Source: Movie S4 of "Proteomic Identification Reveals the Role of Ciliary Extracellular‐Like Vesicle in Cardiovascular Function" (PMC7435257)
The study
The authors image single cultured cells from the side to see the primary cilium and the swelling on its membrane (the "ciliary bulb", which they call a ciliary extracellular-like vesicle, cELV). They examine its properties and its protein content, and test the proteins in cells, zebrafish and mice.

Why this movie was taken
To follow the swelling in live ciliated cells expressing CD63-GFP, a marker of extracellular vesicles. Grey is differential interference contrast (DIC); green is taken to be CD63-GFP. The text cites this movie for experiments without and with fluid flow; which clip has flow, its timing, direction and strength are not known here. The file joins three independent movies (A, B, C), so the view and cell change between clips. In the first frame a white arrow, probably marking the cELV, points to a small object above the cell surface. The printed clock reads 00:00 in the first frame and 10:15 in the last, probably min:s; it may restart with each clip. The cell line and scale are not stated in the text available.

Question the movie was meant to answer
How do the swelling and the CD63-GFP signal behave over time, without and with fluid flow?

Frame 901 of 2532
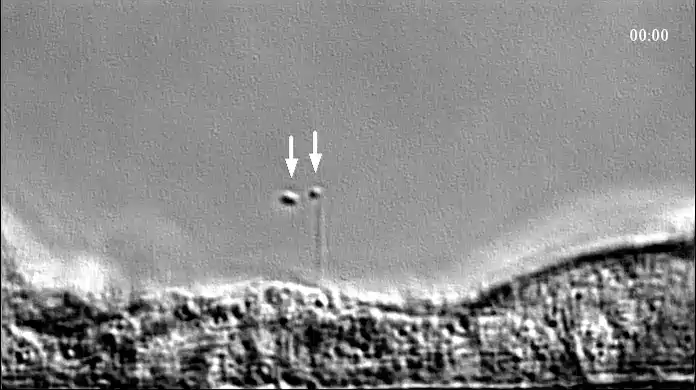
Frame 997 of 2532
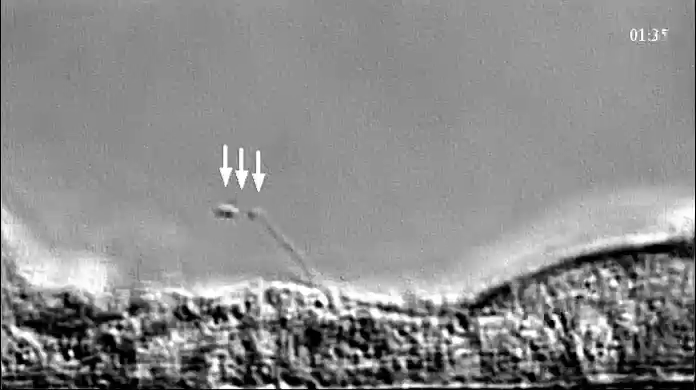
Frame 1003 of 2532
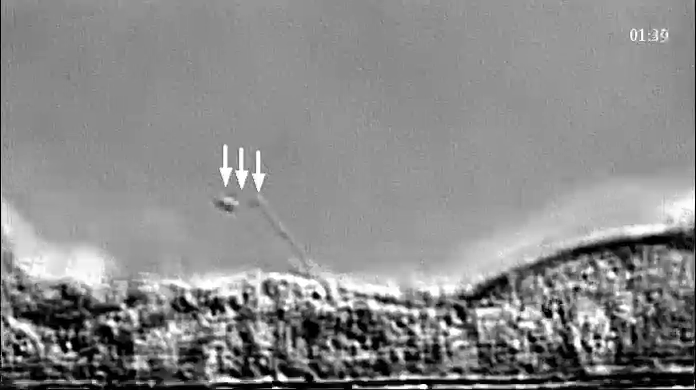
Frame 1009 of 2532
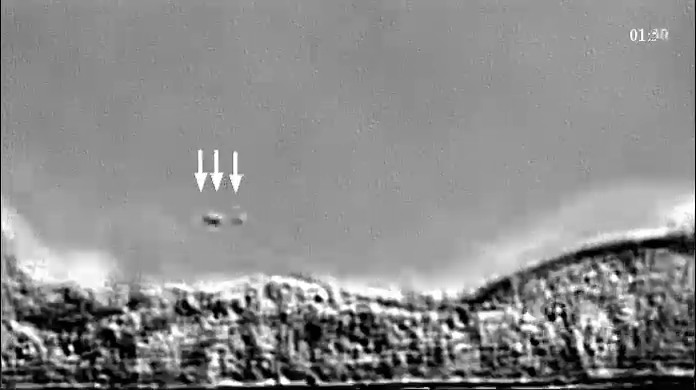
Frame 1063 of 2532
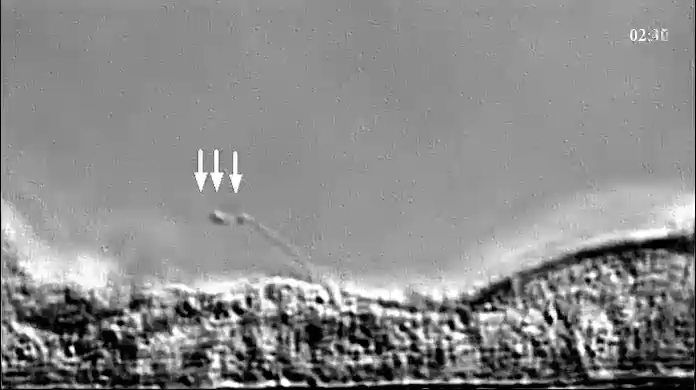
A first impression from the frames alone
The larger tip body behaves like a weathervane: its link keeps one direction while the cilium rotates beneath it. In the frames, the line from the tip body to the larger body stays nearly parallel to the apical surface, at 00:00 with the shaft upright and later with it strongly leaned. The angle between shaft and link therefore opens from roughly a right angle to a wide obtuse angle. A rigid side bulge or branched axoneme would turn with the shaft, so this implies a flexible hinge or membrane thread. The body also points, before 00:50, toward the side to which the cilium later leans. My inference is that it was already streaming in a weak load before the shaft yielded, making it a possible sensor of local flow direction and a source of tip drag. The notes recorded the constant gap but not the constant direction.

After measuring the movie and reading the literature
Vesicle chain stays level while its cilium leans
In one cilium, in one clip, a short row of vesicles at the tip kept pointing along the cell surface while the cilium tipped over by about 50 degrees, most simply because the row is attached by something bendable.

What could not be tested comes first. There is no flow reversal, tracer, membrane dye or depth information for this clip, and the one three-dimensional check I could run did not exclude a rigid joint. The finding rests on one cilium, one lean.

Clip B shows a primary cilium with a small body at its tip and a larger two-lobed body beside it; the legend calls these three cELVs released by 5 dyn/cm2 shear. The first reader saw that the line joining the bodies stays level while the cilium leans. That is seen in 53 of 63 sampled frames; the other ten could not be fitted. At rest the shaft tilts -3.7±3.2 degrees and the link 9.2±4.8. In the lean the shaft reaches 20-64 degrees and the link averages 0.9±5.1. The slope of link on shaft is -0.18, or -0.23 with a second centroid method, where rigid in-plane rotation needs +1. The link is not perfectly constant: it rises about 8 degrees, and its length falls from 29 to 22 px.

The simplest cause, inferred, is a bendable attachment whose bodies are turned downstream by drag. The beads do change their arrangement, and all vanish together between frames 1211 and 1216. Evidence against: the shaft's apparent length changes from 83 to 99 px, so it leaves the image plane. A rigid joint with a 57 px link fits to 6.8 degrees rms if it may swivel freely. That requires the sharp-looking distal body to sit about 49 px out of plane, so I think it less likely, not excluded.

The claim that the body was already streaming in weak flow before the shaft yielded is not supported. In those 50 s the shaft drifted from +3 to -9 degrees, away from the later lean, while the link kept pointing left. A stiff pre-bent hook explains this at least as well. Membrane continuity is untested: no thread is resolved and no marker is shown. Sensing is untested.

Movies S1, S2 and S8 cannot test it: 0 of 3 shows a separated second body on a visible, clearly leaning shaft.

The paper reports release, shape change on bending and a tip-sphere drag model, with beaded CD63-GFP in Fig. S2, but no chain angle in what I read. Hinged deflection of primary cilia is already known (PMC3555858). What is left is a vesicle chain as the hinged part, in a single cilium: real, ordinary in mechanism, modest in interest.

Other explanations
1. Rigid branch turning in the image plane. Against: slope -0.18, and a constant included angle leaves 25.5 deg rms. Probability <0.03.
2. Rigid joint with out-of-plane tilt and swivel. For: a fit with constant 3-D angle (64 deg), true link 57 px and true shaft 100 px leaves only 6.8 deg rms, close to the frame-to-frame spread, so this measurement does NOT exclude it; shaft length change 83.5 to 99.3 px. Against: the fit freely chooses the out-of-plane sign in each frame, clips shafts longer than 100 px (up to 112 seen), and puts the distal body about 49 px out of plane at rest, about 1.7 times the visible gap, though it is sharp and high-contrast. With links of 35 px or less the fit is worse (10.8 deg rms). Probability 0.2.
3. Elastic hook, pre-bent at rest and unbent by drag: a sub-case of the best explanation. For: held direction at rest and the opposite drift of the shaft. For the rest period about 0.45.
4. Weak leftward stream already at rest (first reader). For: link points toward the later downstream side. Against: shaft drift to -9 deg; no tracer. For the rest period 0.2; remainder undecided.
5. Stuck debris rather than membrane on the tip. Not excluded, no marker in this clip: about 0.15, compatible with 1-3.
6. Separate out-of-focus cilium. Against: gap 17-30 px kept over about 100 px of travel, joint disappearance. <0.03.

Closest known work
Nearest opened outside paper: PMC3555858 (abstract-length, read whole). Same: primary cilia under flow deflect smoothly, by rigid-body rotation, or hinged/kinked. Differs: no vesicles. Left as new: the bend sits between the shaft and a vesicle chain, in one cilium.
PMC7435257 (source, opened): same clip, release and tip drag; no link angle.
PMC8077156 (passages opened): flow-induced ciliary EVs, proteomics; no orientation in the passages seen.
PMC4928115 (not opened, abstract): neutrophil tethers trailing at the rear under shear in side view; not cilia.
PMC6219037, PMC6699714 (not opened, abstracts): tip excision and whole-cilium shedding; no link angle in the abstracts.

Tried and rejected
Rigid in-plane rotation: rejected. Stage jump as cause: rejected. Rigid joint in 3-D: tried, not rejected. Resolving a thread between bodies: only haloes. Slope within rest frames: uninformative (-0.85 to 1.50). Repetition in S1, S2, S8: unsuitable geometry. Six literature searches: no paper found on vesicle-chain orientation on a cilium.

